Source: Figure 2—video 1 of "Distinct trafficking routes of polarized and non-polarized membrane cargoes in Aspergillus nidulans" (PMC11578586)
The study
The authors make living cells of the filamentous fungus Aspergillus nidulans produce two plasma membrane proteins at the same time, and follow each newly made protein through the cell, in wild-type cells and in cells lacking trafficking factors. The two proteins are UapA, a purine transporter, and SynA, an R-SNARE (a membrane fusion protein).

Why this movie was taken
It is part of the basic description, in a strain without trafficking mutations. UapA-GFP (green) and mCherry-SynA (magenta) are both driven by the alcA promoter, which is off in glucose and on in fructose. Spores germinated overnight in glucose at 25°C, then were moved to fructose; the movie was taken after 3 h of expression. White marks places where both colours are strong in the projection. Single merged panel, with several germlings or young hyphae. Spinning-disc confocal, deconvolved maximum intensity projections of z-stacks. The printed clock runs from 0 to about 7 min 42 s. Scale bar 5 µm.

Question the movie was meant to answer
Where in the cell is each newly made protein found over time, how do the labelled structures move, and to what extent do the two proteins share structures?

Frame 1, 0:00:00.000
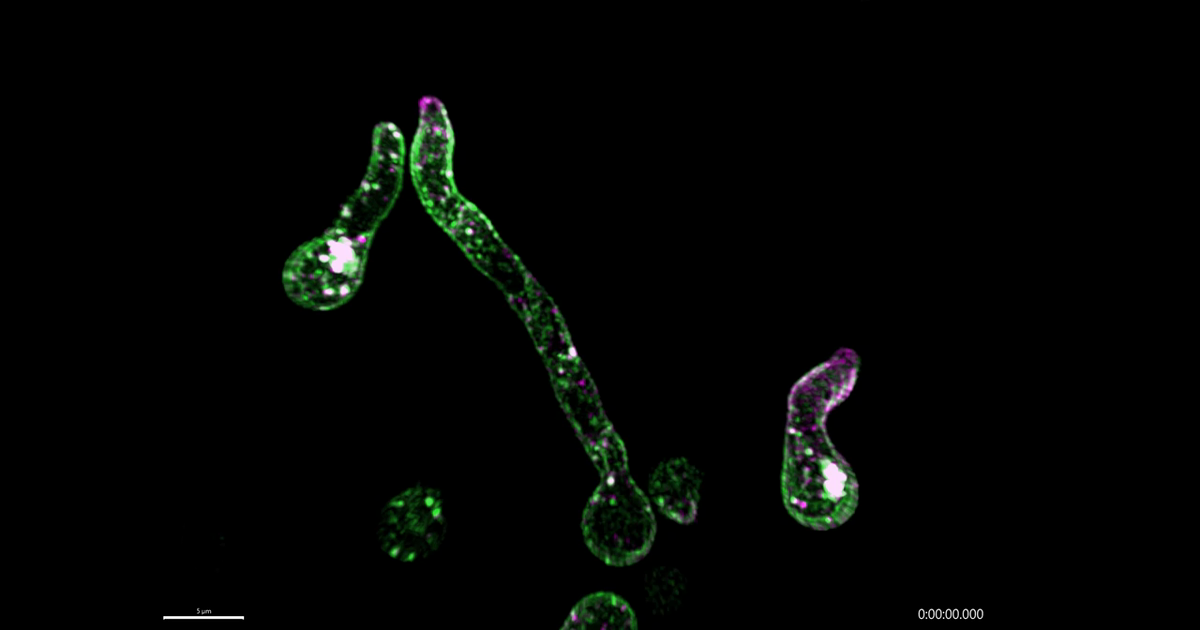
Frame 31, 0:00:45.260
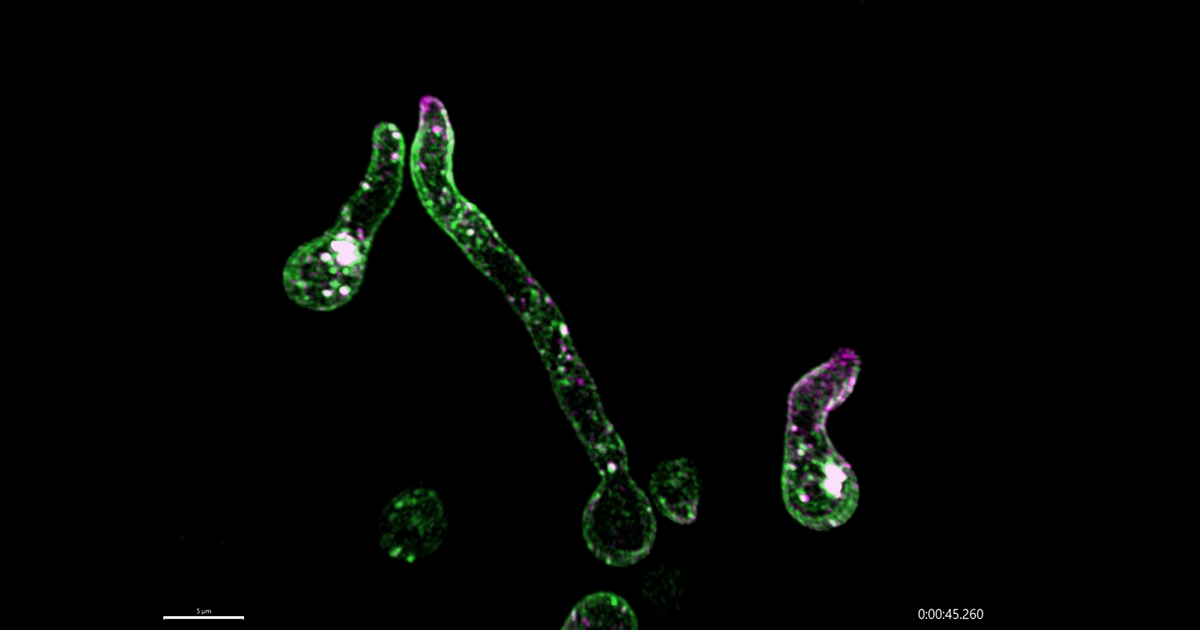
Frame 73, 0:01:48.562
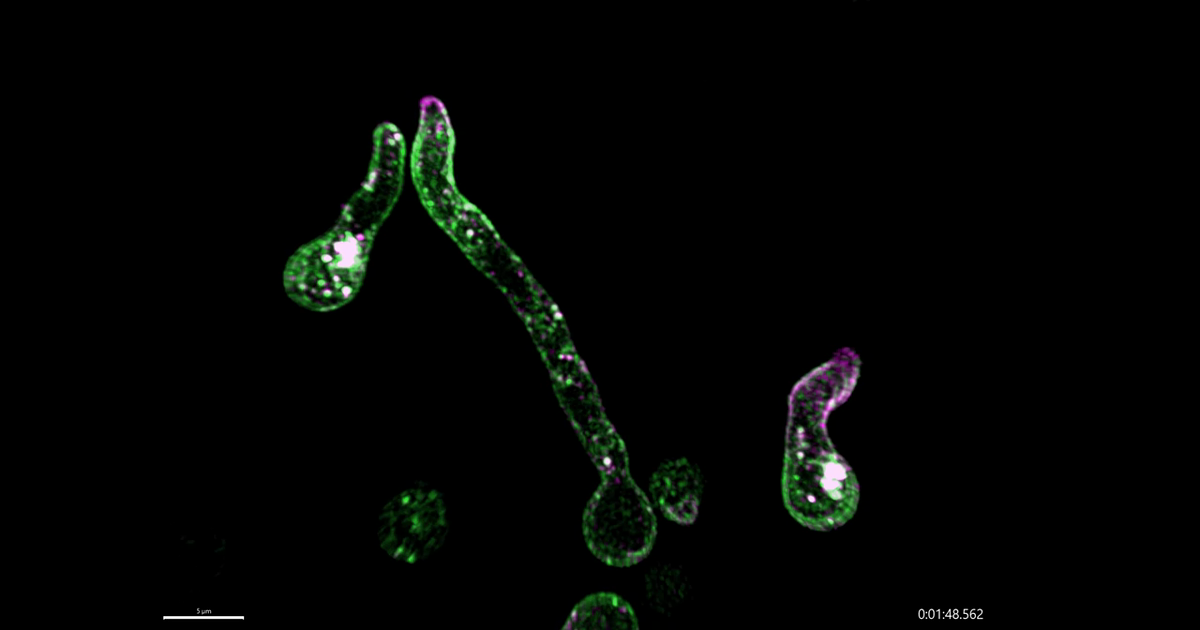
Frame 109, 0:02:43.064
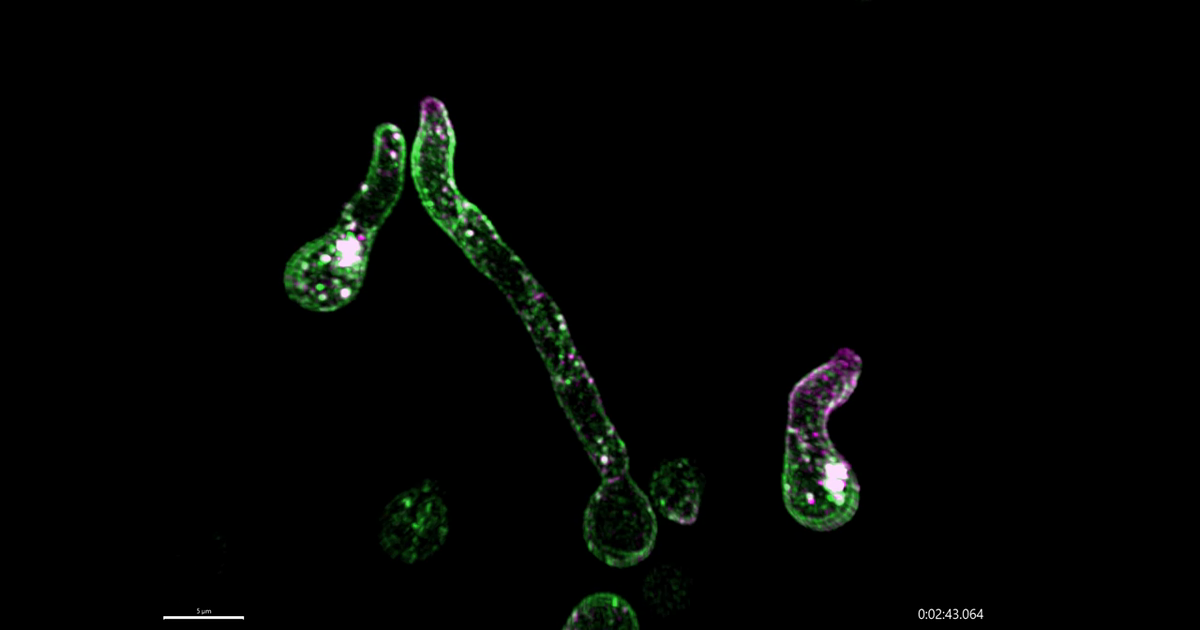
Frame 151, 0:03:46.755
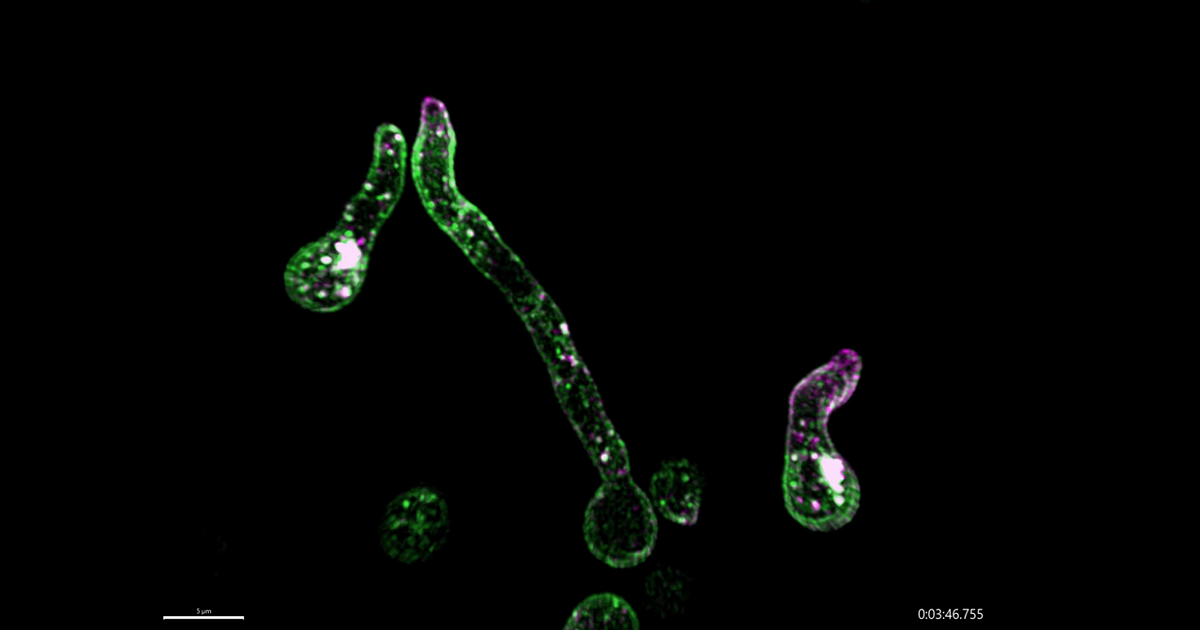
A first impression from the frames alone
Surface cargo composition switches at the neck although no lasting septum is seen. Frames: SynA lines the germ tube membrane well behind the apex, then gives way near the neck to a mainly UapA outline round the conidial body; the switch stays near the neck throughout. Knowledge: endocytic recycling can keep SynA polarised, but that usually predicts an apical domain, not one ending at the spore neck. Inference: the neck may be a diffusion barrier (for example a septin collar), or SynA may mark only membrane made since induction, with the spore membrane older.

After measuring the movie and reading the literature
SynA fades along the tube, not at neck
In one young fungal cell the surface colour does change near the spore neck, but the tip protein SynA has faded gradually along the short tube before that point, and the sharper rise of the transporter UapA is clear on only one side of that cell, so a barrier at the neck is not shown.

The claim of a neck barrier fails the tests that can be run, and the decisive ones (photobleaching across the neck, septin label, single-plane profiles in many germlings) cannot be run here.

The first reader saw the bent germling's surface turn from SynA-rich to UapA-rich at the neck. That colour change is visible in this one cell throughout the movie. Following each channel along the outline at about 50 distinct time points shows two different causes. On the left flank, the only one clear of a saturated internal blob, SynA declines gradually, with a midpoint about 6 µm from the apex and a spread of about 3.5 µm, and is at or near its floor by the neck. What changes sharply there is UapA, from 81 to 151 within about 0.4 µm, with a body/tube ratio above 1.4 at every time point.

Several measurements go against giving that UapA edge a special meaning. On the opposite flank of the same cell it is weak. The long hypha has a UapA difference on one flank and none on the other. Steps as large as the best one occur at 17% of positions along the bent cell's own outline. In another movie, two germlings change UapA level across the neck in the opposite direction and over 2-3 µm. The right-flank SynA fall is steeper than the left, 1.2 µm, but lies beside the blob. The left germling is too contaminated to count.

The simplest account is ordinary SynA polarity in a very short tube. The tube is only about 8-9 µm long on its left flank, so a normal subapical tail runs out near the neck. In the long hypha SynA fades far from any neck. The source paper states that SynA is apical with subapical overlap while UapA is non-polarised or anti-polarised, and its Fig. 4C wild-type cell shows a SynA tail running down much of the tube and fading before a dim spore body. Endocytic recycling at a subapical collar is the published mechanism (PMC5880334); it was not tested here. The 'older membrane' idea fits poorly, because UapA, under the same inducible promoter, is high on the spore body.

What is seen is one cell with a gradual SynA tail and, on one flank, a steady narrow UapA rise. What is untested is why UapA is uneven. I rate a neck barrier at about 0.08 and overall interest as low: the main pattern is already in the source paper.

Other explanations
A. Diffusion barrier or septin collar at the neck. The tests it needs (FRAP across the neck, septin label, single-plane profiles in many germlings) cannot be run on these files. For: narrow, stationary UapA edge on 1 flank of 1 cell. Against: weak on the opposite flank of the same cell (0.13), absent on one flank of the long hypha (0.03), not above ordinary outline variation, opposite sign and gradual in fig2-video2, no SynA step. About 0.08.
B. SynA marks only membrane made since induction. For: SynA is low on the body. Against: both cargoes use the same inducible promoter, and UapA is high on the body; SynA fades within the tube before the neck. About 0.05. Test needed (cells by tube length and induction time) not possible.
C. Projection, focus or display artefact for the UapA edge. For: maximum projections, merged 8-bit display, flank asymmetry, bright blob. Against: UapA rises while SynA does not on the same left flank; it persists in the last stack. About 0.2; channel-specific focus not excluded.
D. Basal or forming septum. Septum-like bands are seen in other cells; no lasting line at this neck. About 0.07.

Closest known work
Nearest: PMC11578586 (source; opened, passages and figures). Same: apical SynA with subapical overlap, non- or anti-polarised UapA, including a wild-type cell with a long SynA tail (Fig. 4C). Left as new: only an undescribed, narrow UapA edge on one flank of one cell.
PMC5880334 (opened, passages): SynA and ChsB kept apical by the endocytic collar; accounts for SynA without a neck barrier. Differs: compact 3-4 µm dome in fast hyphae.
PMC9021693 (opened, passages): PmaA on subapical membrane, nearly absent from the tip; no neck boundary in the passages read.
PMC3963935 (opened, passages): septins can act as diffusion barriers, a general statement; no cargo test at a spore neck in the passages read.
PMC2845612 (search result only): septin rings at the bases of emerging hyphal initials.

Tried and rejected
First crop missed the cell. One of three lines in fig2-video2 missed the cell and was discarded. My earlier reading, a sharp UapA step tied to the neck on both flanks, was tested against the rest of the outline and the opposite flank and did not hold, so I narrowed it to one flank. The unbiased step scan had already ranked it only third on that outline. The left germling is contaminated by puncta and the blob, so it is not counted as a repeat. Simple green-to-red bleed-through does not explain the SynA floor on the body, which stays near 60-70 while UapA varies from 88 to 165.

